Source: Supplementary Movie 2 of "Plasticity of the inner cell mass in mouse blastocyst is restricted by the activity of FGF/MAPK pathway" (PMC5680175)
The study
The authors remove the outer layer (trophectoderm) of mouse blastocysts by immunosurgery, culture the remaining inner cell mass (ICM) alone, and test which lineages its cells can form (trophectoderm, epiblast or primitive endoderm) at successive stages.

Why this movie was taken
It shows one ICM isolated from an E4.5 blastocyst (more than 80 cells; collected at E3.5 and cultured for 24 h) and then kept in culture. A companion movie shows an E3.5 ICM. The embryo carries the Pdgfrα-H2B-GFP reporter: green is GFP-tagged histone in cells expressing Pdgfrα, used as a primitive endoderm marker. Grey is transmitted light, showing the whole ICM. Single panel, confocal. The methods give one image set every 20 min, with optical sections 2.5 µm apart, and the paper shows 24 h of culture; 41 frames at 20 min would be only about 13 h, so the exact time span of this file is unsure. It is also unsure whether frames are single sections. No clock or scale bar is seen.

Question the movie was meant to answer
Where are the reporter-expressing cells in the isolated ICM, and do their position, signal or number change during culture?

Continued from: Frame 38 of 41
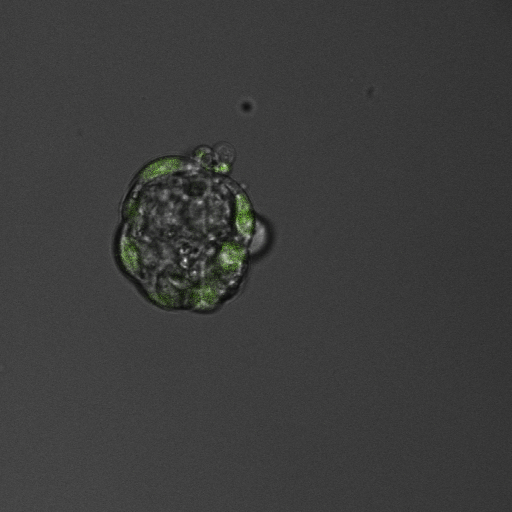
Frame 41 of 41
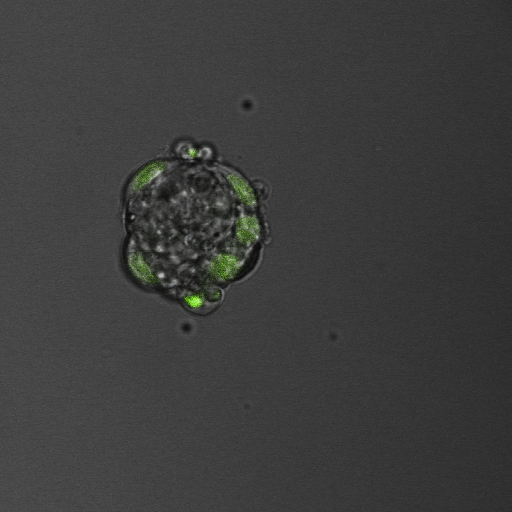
A third primitive endoderm cell is probably dying, at the lower pole. Its H2B-GFP chromatin looked compact and bright one interval in, then broader and dimmer, and is now an intensely bright mass in a bulging cell, beside a small round body with faint signal. This resembles the earlier deaths. The intermediate dimming probably reflects another section or an overlapping nucleus, and mitosis remains possible because the movie ends before any outcome.

The shell and older remains turned slightly counter-clockwise, mostly in the first interval, reversing the earlier direction; this favours passive rocking over collective migration. The right-flank dome gave way to small signal-free bodies, so it was more likely a bleb or debris than a dying cell.

Five other clear nuclei remain peripheral, several flattened, though clefts persist below. Across the movie, Pdgfrα-expressing cells stayed outside a core with no clear positive nuclei. Some died, but shifting sections prevent a reliable total count or expression trend.

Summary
This inner cell mass keeps its lineages apart after losing its trophectoderm. Cells with strong Pdgfrα reporter, presumably primitive endoderm, form a shell around a dim, probably epiblast, core. FGF4 from epiblast precursors is known to promote primitive endoderm, but signalling was not imaged. At the start, positive nuclei lined most of the rim in this plane, and one flank looked bare. By the next frame they were on that flank too, probably through turning or focus rather than spreading, and they were there again in frame 9 (about 2.7 h at 20 min per frame, or 4.8 h if the file spans 24 h).

One surface cell fragmented by frame 17 (5.3 or 9.6 h), was pushed outward and appeared to burst around frames 23–24. Its neighbours moved closer as it collapsed, then its site acquired a smooth outline by frame 25 (8 or 14.4 h), and a labelled surface nucleus came into focus there by frame 27. Parts of the shell then flattened. A second cell probably died by frame 37 (12 or 21.6 h), and a third may be dying at frame 41 (13.3 or 24 h). I saw no cavity form, but without trophectoderm markers this cannot exclude trophectoderm formation.

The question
The movie answers this partly. Position is the clear part: bright reporter nuclei lie at the surface in frames 1, 9, 17, 25 and 41, and none entered or arose in the core. The core is not wholly dark. Faint nucleus-shaped patches, about a tenth to a fifth as bright as surface nuclei, appear in frames 3–5, 10–12 and 27–28; they could be weak or leftover reporter in epiblast or nuclei above or below the plane. Surface nuclear order stayed largely stable through the later turning, so I see no inward sorting. In other isolated inner cell masses, primitive endoderm cells moved outward during sorting at E3.5–E4.0 and rarely changed fate [PMC11906357], which fits a partition already finished here.

Signal and number are not resolved. About eight or nine nuclei were visible in frame 1, about nine or ten in frames 9 and 17, about seven in frame 25, and five plus one condensed mass in frame 41. Deaths probably contribute to the fall, but shifting focus does too: the count dropped to four or five and recovered to seven. Stable H2B-GFP also hides promoter shutdown, and the condensed bright spots do not show higher expression.

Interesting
1. Dying primitive endoderm cells are expelled outward (frames 17–25 and 37, perhaps 41). This could be selective loss through insufficient survival signalling, or isolation and imaging stress. In intact blastocysts, engulfment of apoptotic cells is more common than extrusion [PMC8085119], so the free surface may favour shedding. I am confident of the first death, fairly confident of the second and unsure of the third. Test with a live caspase reporter, added PDGF or a PDGFRα inhibitor, and unimaged controls.

2. The shell may seal gaps in two steps. Nuclei beside the first corpse drew together by roughly a fifth to a third as the cell collapsed (frames 14–17), then stopped, yet a smooth outline formed beneath the corpse (frame 25) and a labelled nucleus appeared there (frames 26–27). Several nuclei look flatter by frame 41. This could mark epithelial maturation; primitive endoderm cells in isolated inner cell masses are known to flatten on reaching the surface and have lower surface tension than epiblast [PMC11906357]. Confidence is moderate, because section changes can mimic both approach and flattening. Test with a membrane label in full 3D, laminin staining and myosin inhibition.

3. The core may not be completely reporter-negative. If its faint patches are real epiblast nuclei, they may retain H2B-GFP from an earlier phase of expression, or express it weakly. Confidence is low. A smooth surface cell at the lower right shows the same caution from the other side: it looked unlabelled through frames 17–25, but a labelled nucleus lay there in frames 10–12, so its nucleus was probably out of plane. Test with a nuclear label in all cells, full 3D tracking, then NANOG, GATA4 and CDX2 staining.

